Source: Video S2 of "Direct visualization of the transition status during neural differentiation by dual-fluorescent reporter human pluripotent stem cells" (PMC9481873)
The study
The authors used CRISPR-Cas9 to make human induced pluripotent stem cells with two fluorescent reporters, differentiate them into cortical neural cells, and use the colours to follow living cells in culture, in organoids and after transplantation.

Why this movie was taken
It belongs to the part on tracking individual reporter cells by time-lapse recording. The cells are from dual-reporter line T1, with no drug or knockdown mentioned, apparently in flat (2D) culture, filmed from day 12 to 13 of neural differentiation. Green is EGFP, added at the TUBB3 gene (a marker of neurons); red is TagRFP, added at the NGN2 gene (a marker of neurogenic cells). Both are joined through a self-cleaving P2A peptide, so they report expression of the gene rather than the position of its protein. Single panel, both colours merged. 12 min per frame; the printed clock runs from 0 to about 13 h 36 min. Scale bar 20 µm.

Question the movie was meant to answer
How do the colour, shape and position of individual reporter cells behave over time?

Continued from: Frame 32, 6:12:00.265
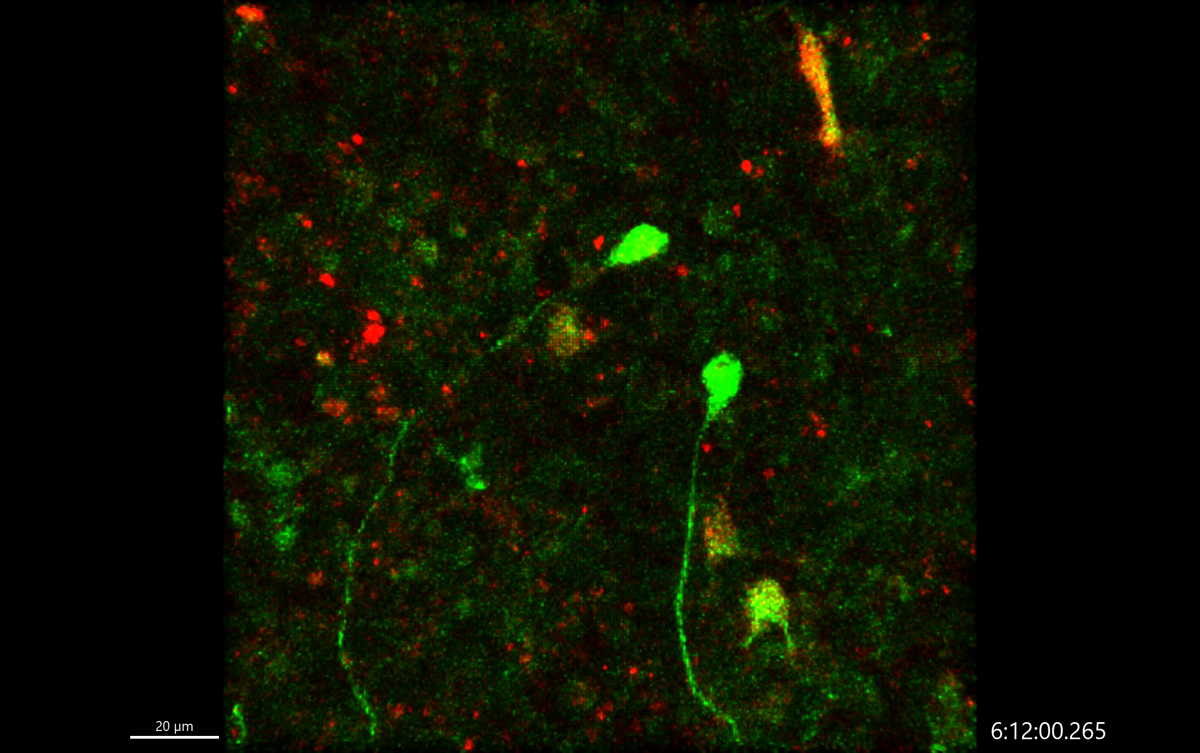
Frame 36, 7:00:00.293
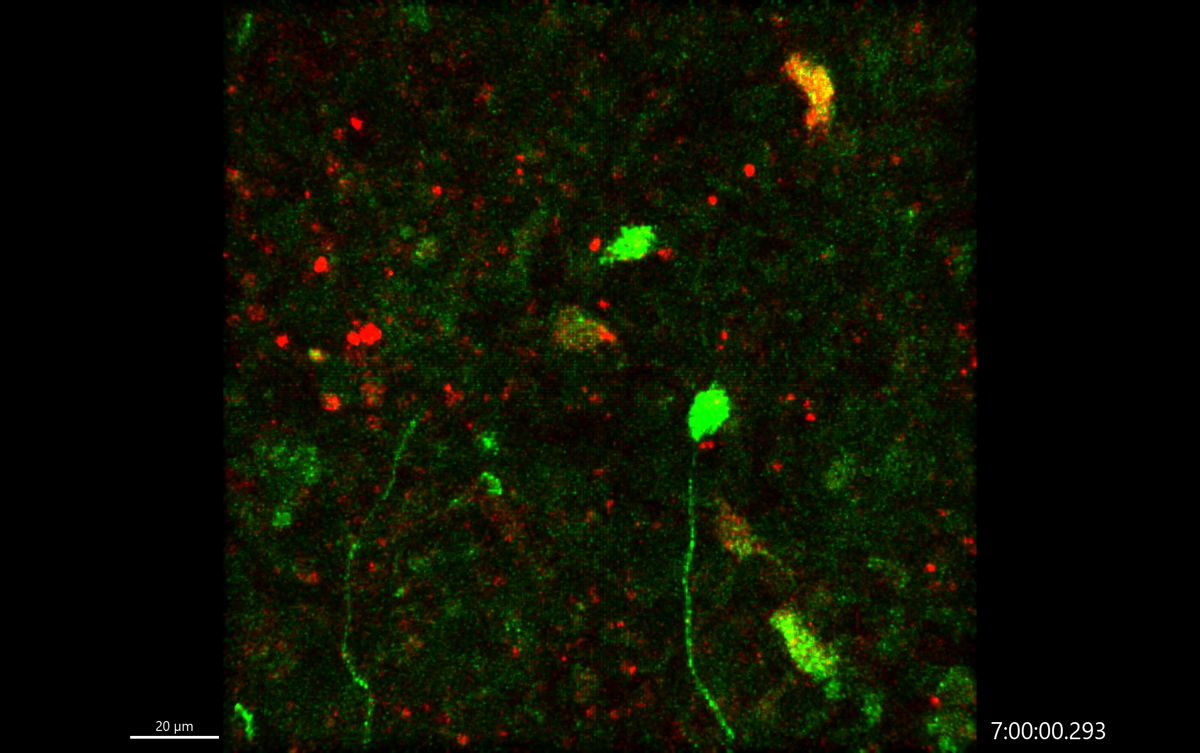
The dual-reporter cell that had two competing short processes now breaks symmetry and moves. One process is lost from view while the one farther from the first neuron's neurite lengthens by 6:36; the cell body then pours into it, making a rod and advancing about 12 µm in all. Probably microtubules and actomyosin favour the winner, as proposed for the TagRFP-rich cell. Its neighbour tapers and sends a thin process toward it.

The TagRFP-rich cell does the reverse: it shortens from a spindle to a bent, blunt body and its leading process is no longer visible, so polarity here is reversible.

The EGFP-rich neuron's soma fills the cytoplasmic cone by 6:24, nearly pauses, then its rear catches up after 6:36, for about 7 µm overall. This front-then-rear order supports two-step translocation, although the nucleus itself is unlabelled. The second neuron mostly compacts. No cell switches reporter outright, but EGFP keeps gaining on TagRFP in both reshaping cells: the ratio goes from about 0.5 to 0.6 in the TagRFP-rich cell and from about 1.7 to 2 in the moving dual-reporter cell. The gain continues while the first cell loses its polarity, so it is not tied to one shape.

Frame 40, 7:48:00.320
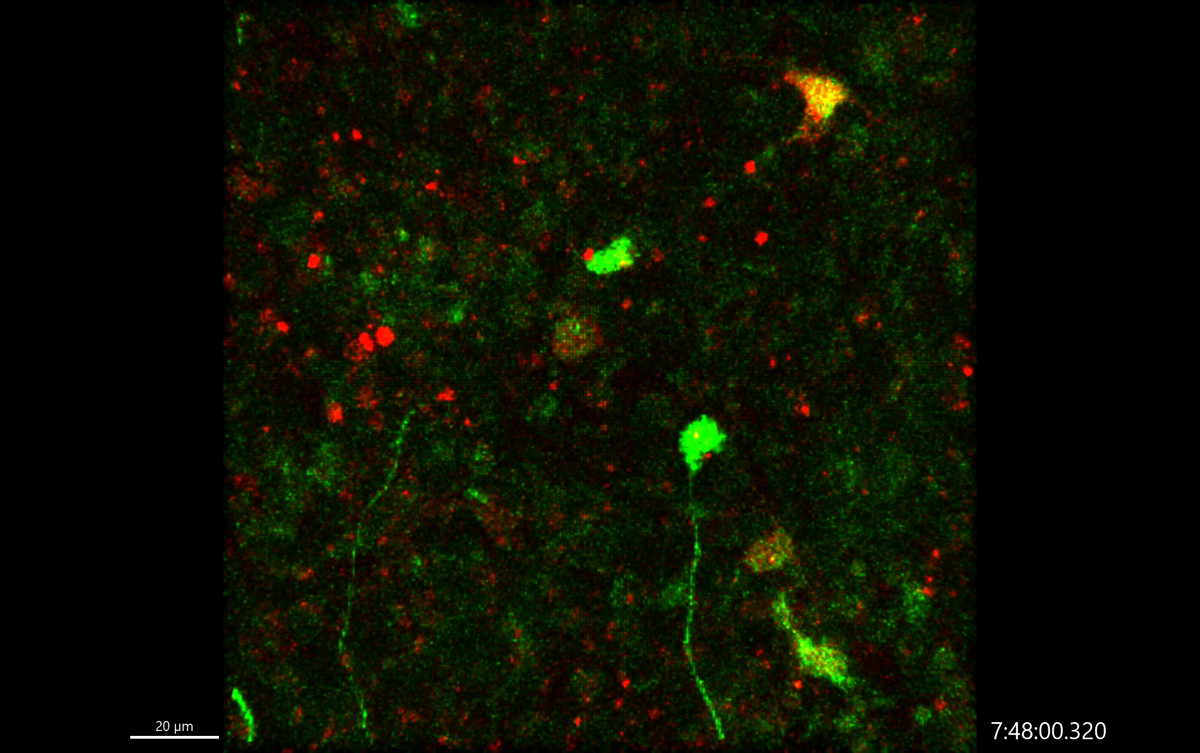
The pair of dual-reporter cells travels in the same direction, the rear one following. The rear cell pours its soma about 9 µm along the thin process it had pointed at its partner, and that process is no longer visible by 7:36, which suggests it served as a guide for movement. The front cell stretches forward until 7:24, then its soma shifts about 5 µm while its rear narrows into a process roughly 12 µm long. The rear tip does not follow and even ends slightly farther back, so rear adhesion, perhaps with some regrowth toward the partner, probably shaped it.

The EGFP-rich neuron advances about 6 µm, slowing between 7:24 and 7:36, and forms another cone at its process base. The second neuron moves about 5 µm, continuing its drift.

The TagRFP-rich cell opens from a bent body into a triangle with several arms, strengthening the view that its polarity is reversible. Its EGFP-to-TagRFP ratio, about 0.6, is now roughly three times its opening value, with most of the change coming from added EGFP. This fits a gradual rise in TUBB3 reporter, although thickness or focus could add to it.

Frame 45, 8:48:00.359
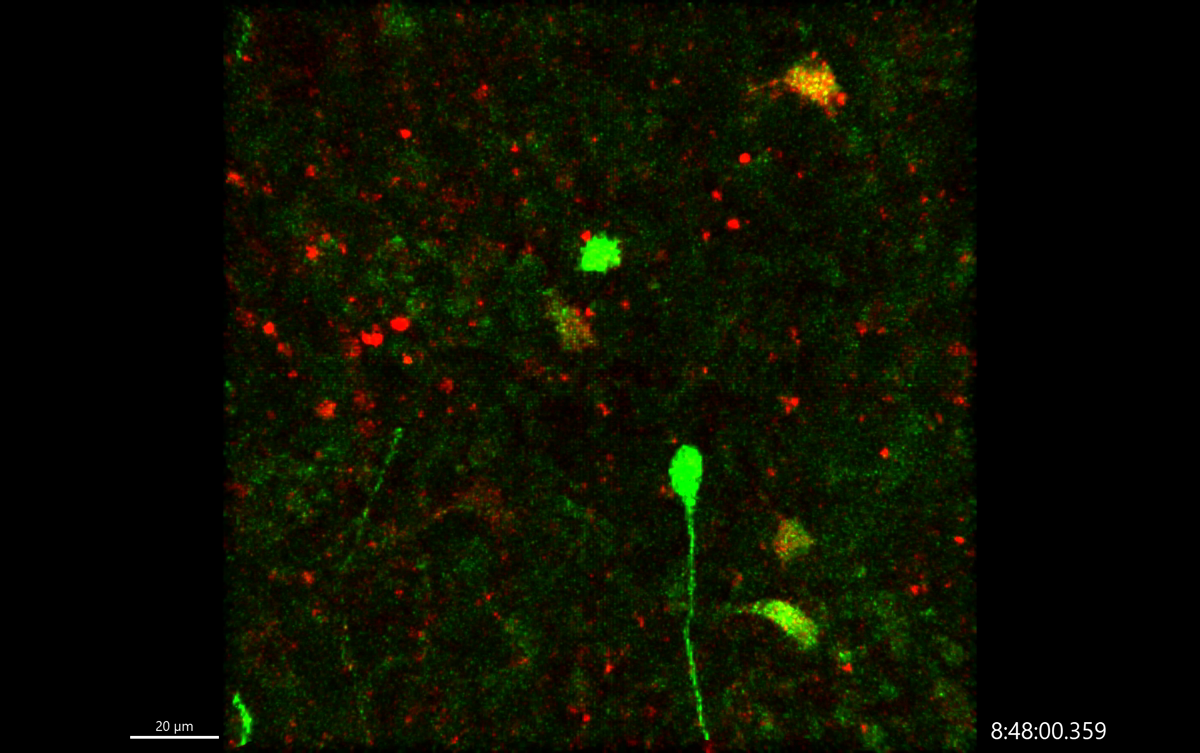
The front cell of the dual-reporter pair reverses its polarity. Until 8:00 it still spreads a foot at its old leading end. That end then draws in as the process behind it thickens, and the body flows about 10 µm back along it. By 8:48 the cell is a crescent with a new thin process reaching toward the first neuron's neurite. The process I read as an adhering rear therefore became the front, perhaps because its microtubules were already organised while the other end lost adhesion. Its partner shifts about 6 µm sideways, so the two no longer travel together.

The EGFP-rich neuron advances about 8 µm, mostly by 8:12. Its rear first stretches sideways to a point, then is reeled in as the soma becomes a smooth teardrop and slows, again suggesting release of a rear adhesion. Its neurite straightens, probably under tension.

The TagRFP-rich cell draws in its arms and by 8:24 extends thin processes from one side, which persist. Its EGFP share dips only slightly, within the frame-to-frame scatter, and the ratio stays more than twice its opening value, so the TUBB3 reporter rise levels off without reversing.

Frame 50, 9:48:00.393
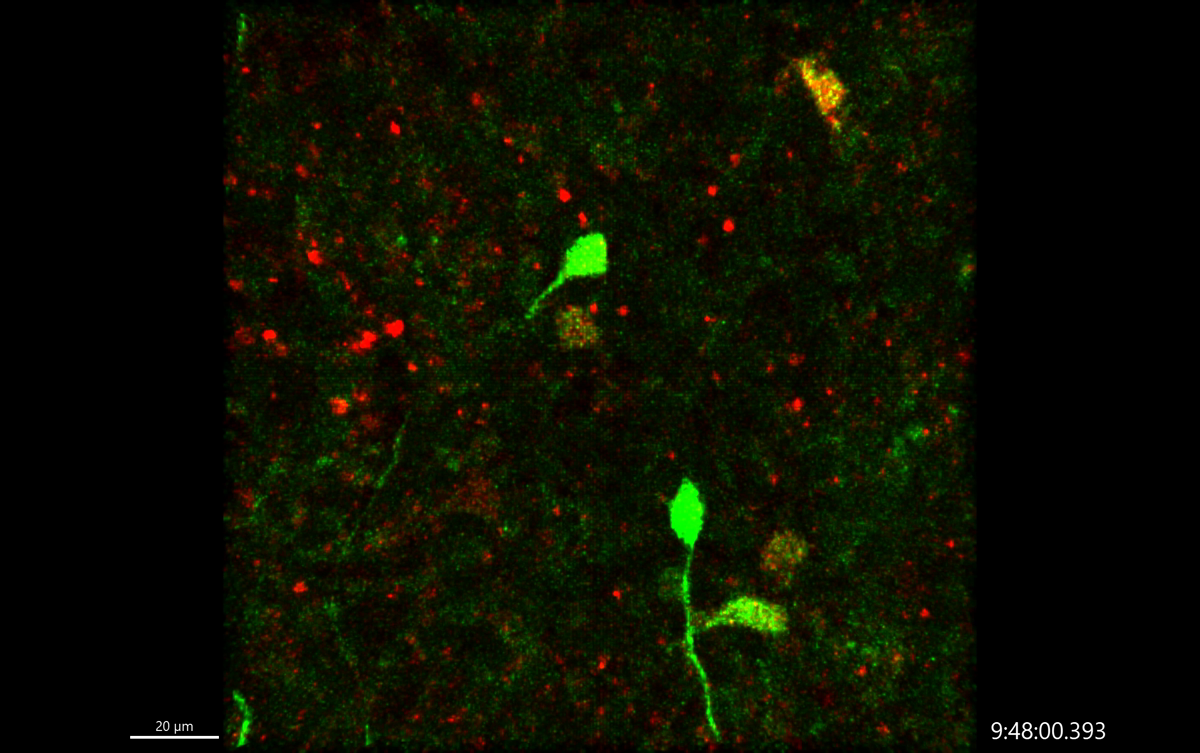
The front dual-reporter cell now uses its reversed polarity to reach the first neuron's neurite. Its thin process apparently touches the neurite by 9:12 and then thickens as the soma moves about 8 µm toward it. This fits attachment at the contact followed by contractile pulling, although they might only overlap in depth. Its former partner stays behind and rounds up. The neurite bends more around the contact, so the straightening I attributed to tension did not last.

The EGFP-rich neuron advances about 9 µm at a nearly steady pace, its rear tapering, so stop-and-go is not its only mode.

The second neuron turns from compact to teardrop-shaped as a process about 13 µm long becomes visible from 9:24. It points toward the distant neurite fragment, so it may be its existing neurite returning to focus; rapid regrowth is possible.

The TagRFP-rich cell loses its thin side processes by 9:24 and elongates along a different axis, again showing unstable polarity. Reporter identities hold.

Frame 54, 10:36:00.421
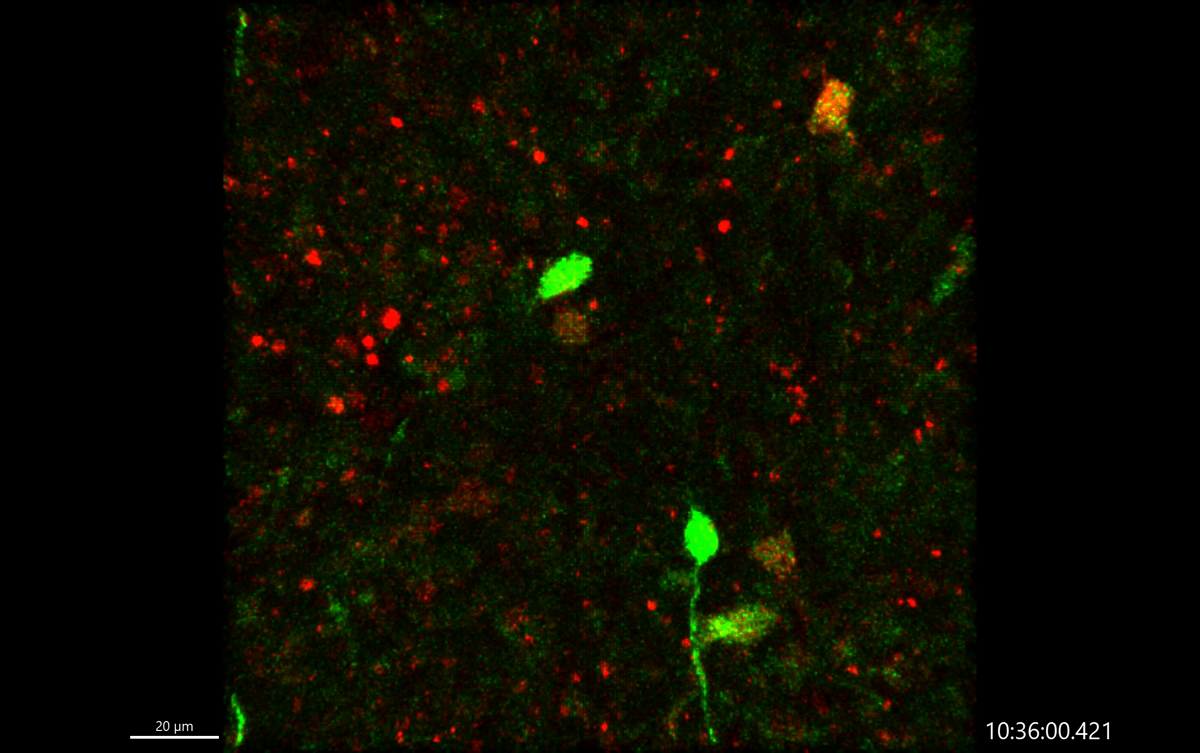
Both neurons move their cell bodies into their leading processes, but their rears behave differently. The EGFP-rich neuron advances about 5 µm, mostly by 10:12, leaving a thin rear tail about 8 µm long. The tail shortens as the soma slows, again suggesting that rear adhesion yields after the soma moves.

The second neuron leaves almost no tail. Its soma advances about 6 µm and elongates, and its thin process shortens until it is barely detectable by 10:24. The soma's front now lies near the old process tip, so part was probably absorbed into the advancing body; any remainder may be out of focus.

The dual-reporter cell shortens its contact process until its blunt front abuts the first neuron's neurite, yet its body shifts only about 2 µm. A faint process appears beyond the contact at 10:12, possibly this cell's extension crossing the neurite, or a branch of it.

The TagRFP-rich cell loses its elongated form and compacts, so its polarity remains unstable. No reporter switch is clear.

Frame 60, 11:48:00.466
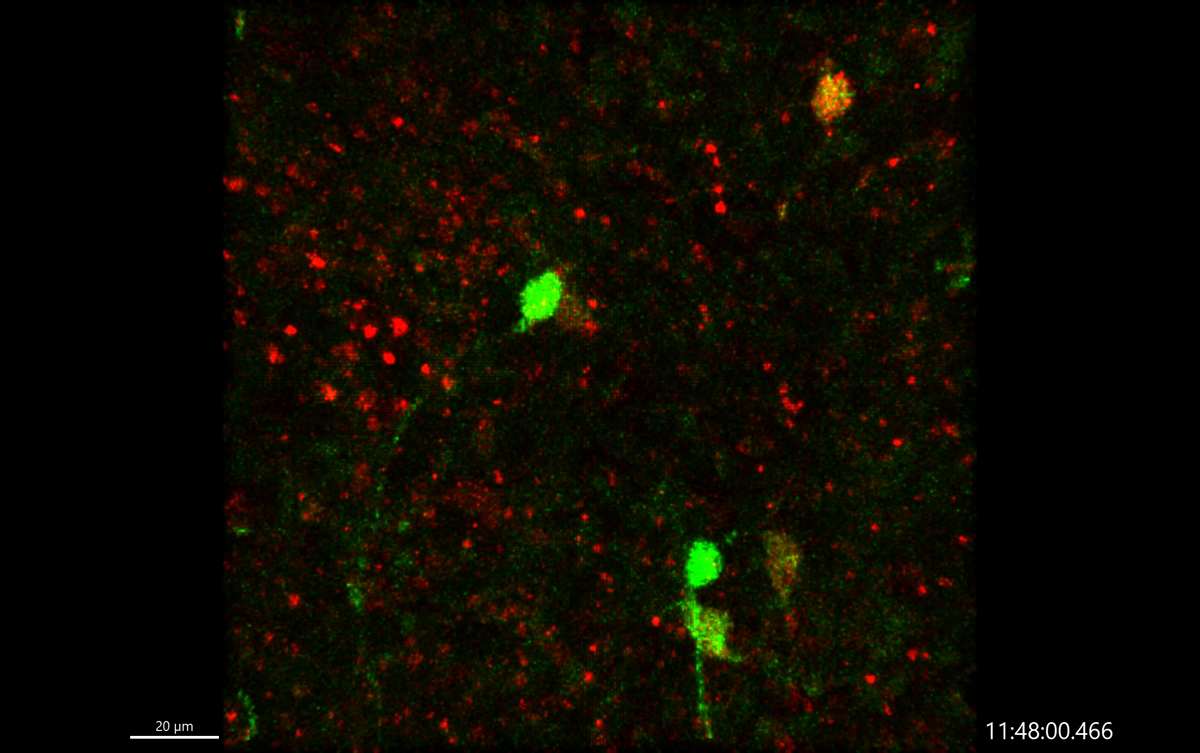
Both neurons keep moving their cell bodies into their leading processes. The EGFP-rich neuron first withdraws its rear tail and rounds up by 11:00 with little advance, then moves about 6 µm fairly steadily, again consistent with rear release preceding movement. A fine side process appears near its rear, clearest at 11:24 to 11:36, reaching toward the former partner cell, and only fragments remain by 11:48; probably a transient exploratory extension, though it could belong to that cell.

The second neuron advances about 7 µm, mostly after 11:12. A faint beaded line now runs from near its leading stub to the distant fragment, so its neurite probably persisted out of focus rather than being absorbed, as I suggested.

The contacting dual-reporter cell compacts and slides about 7 µm onto the first neurite, which kinks at 11:12 and then relaxes, supporting adhesion with contractile pulling. Its former partner elongates into a tapered, tailed form. The TagRFP-rich cell extends a thin process by 10:48, then withdraws it and rounds up. Reporter identities hold.

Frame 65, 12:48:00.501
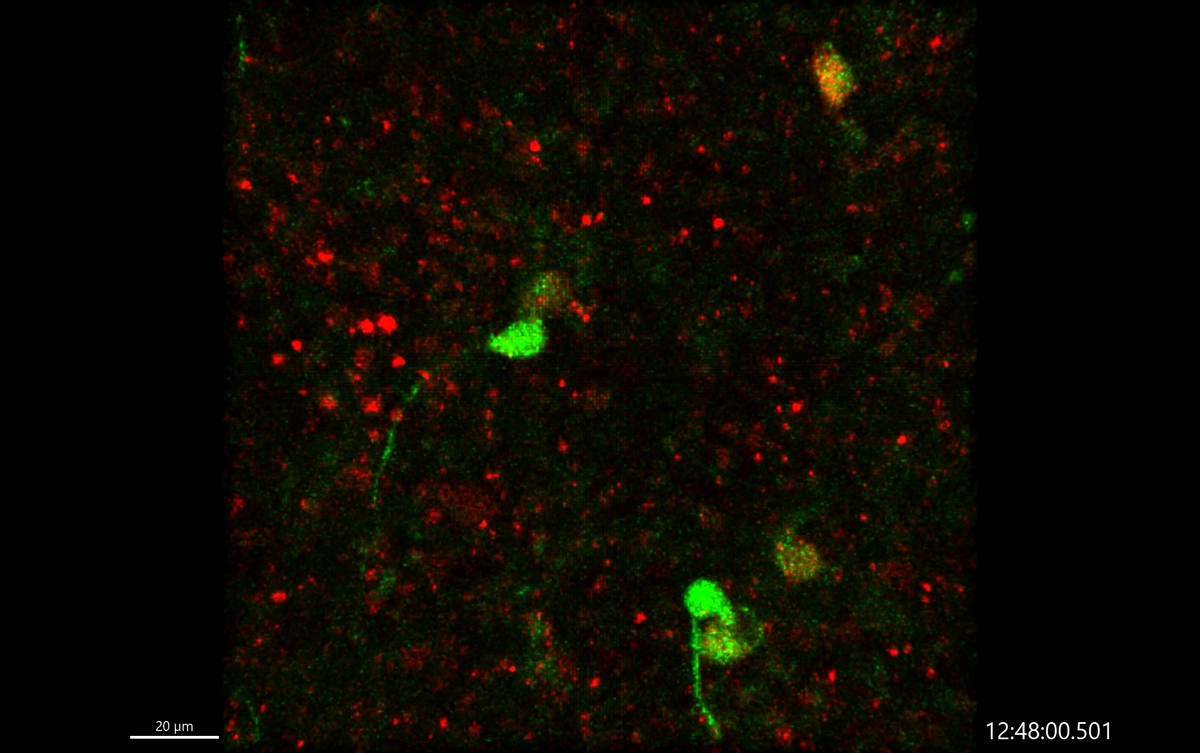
Both neurons continue somal translocation, and the second now gives its clearest evidence. Its soma advances about 10 µm: it tapers toward its process and moves until 12:12, elongates with little net progress until 12:36, then shortens and jumps forward as its rear pulls in. This again fits front extension followed by contraction and release of the rear. At 12:12 a faint continuous arc links the soma to the distant fragment, confirming that its neurite persisted. A dim dual-reporter cell remains behind the soma, so the neuron is probably slipping past it.

The EGFP-rich neuron moves about 8 µm, fastest around 12:12, until its soma abuts the contacting dual-reporter cell. That cell meanwhile opens up: at 12:00 it reaches out a thin arm away from the neurite, and by 12:12 part of its body is a thin rim around a dark centre. The rim persists at 12:48, as if the cell were curling around an unlabelled neighbour or had formed a vacuole. At 12:48 an EGFP-bright lobe of the neuron bulges toward this cell while the neurite passes along its other side; the lobe overlaps the rim, so a new branch is not established.

The TagRFP-rich cell shifts about 4 µm; at 12:12 it bears thin processes at both ends, and by 12:48 only a trailing one is clear. No cell clearly switches reporter.

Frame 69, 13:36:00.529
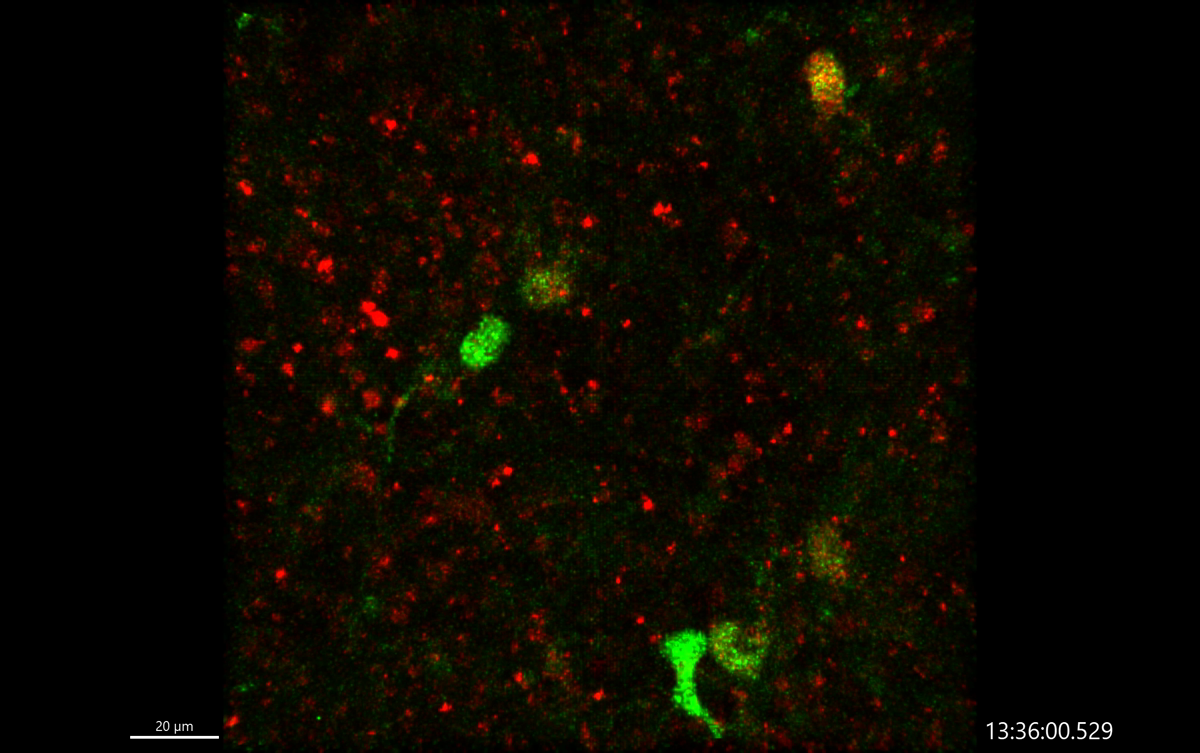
The EGFP-rich neuron passes the dual-reporter cell by committing to its original neurite. Its lobe toward that cell is gone by 13:00 and the process base thickens by 13:12. The soma then streams into it, leaving a flat, two-cornered rear that has advanced about 11 µm. This again fits translocation into a leading process with lagging rear adhesions.

The dual-reporter cell tightens from a broad rim into a horseshoe around a dark centre about 5 µm wide. The centre stays with this cell as the neuron moves on, so it belongs to the cell or to something it holds: a vacuole or an unlabelled cell.

The second neuron advances about 8 µm: it elongates, constricts mid-soma at 13:12, then rounds up as its rear follows, leaving the dim cell behind and confirming that it slipped past.

The TagRFP-rich cell hardly moves. Over 13.6 h, no tracked cell switches from one reporter to the other, while shape and position change repeatedly. The mix does drift: the TagRFP-rich cell ends with an EGFP-to-TagRFP ratio near 0.7, up from 0.2, and the dual-reporter cell's has roughly doubled.

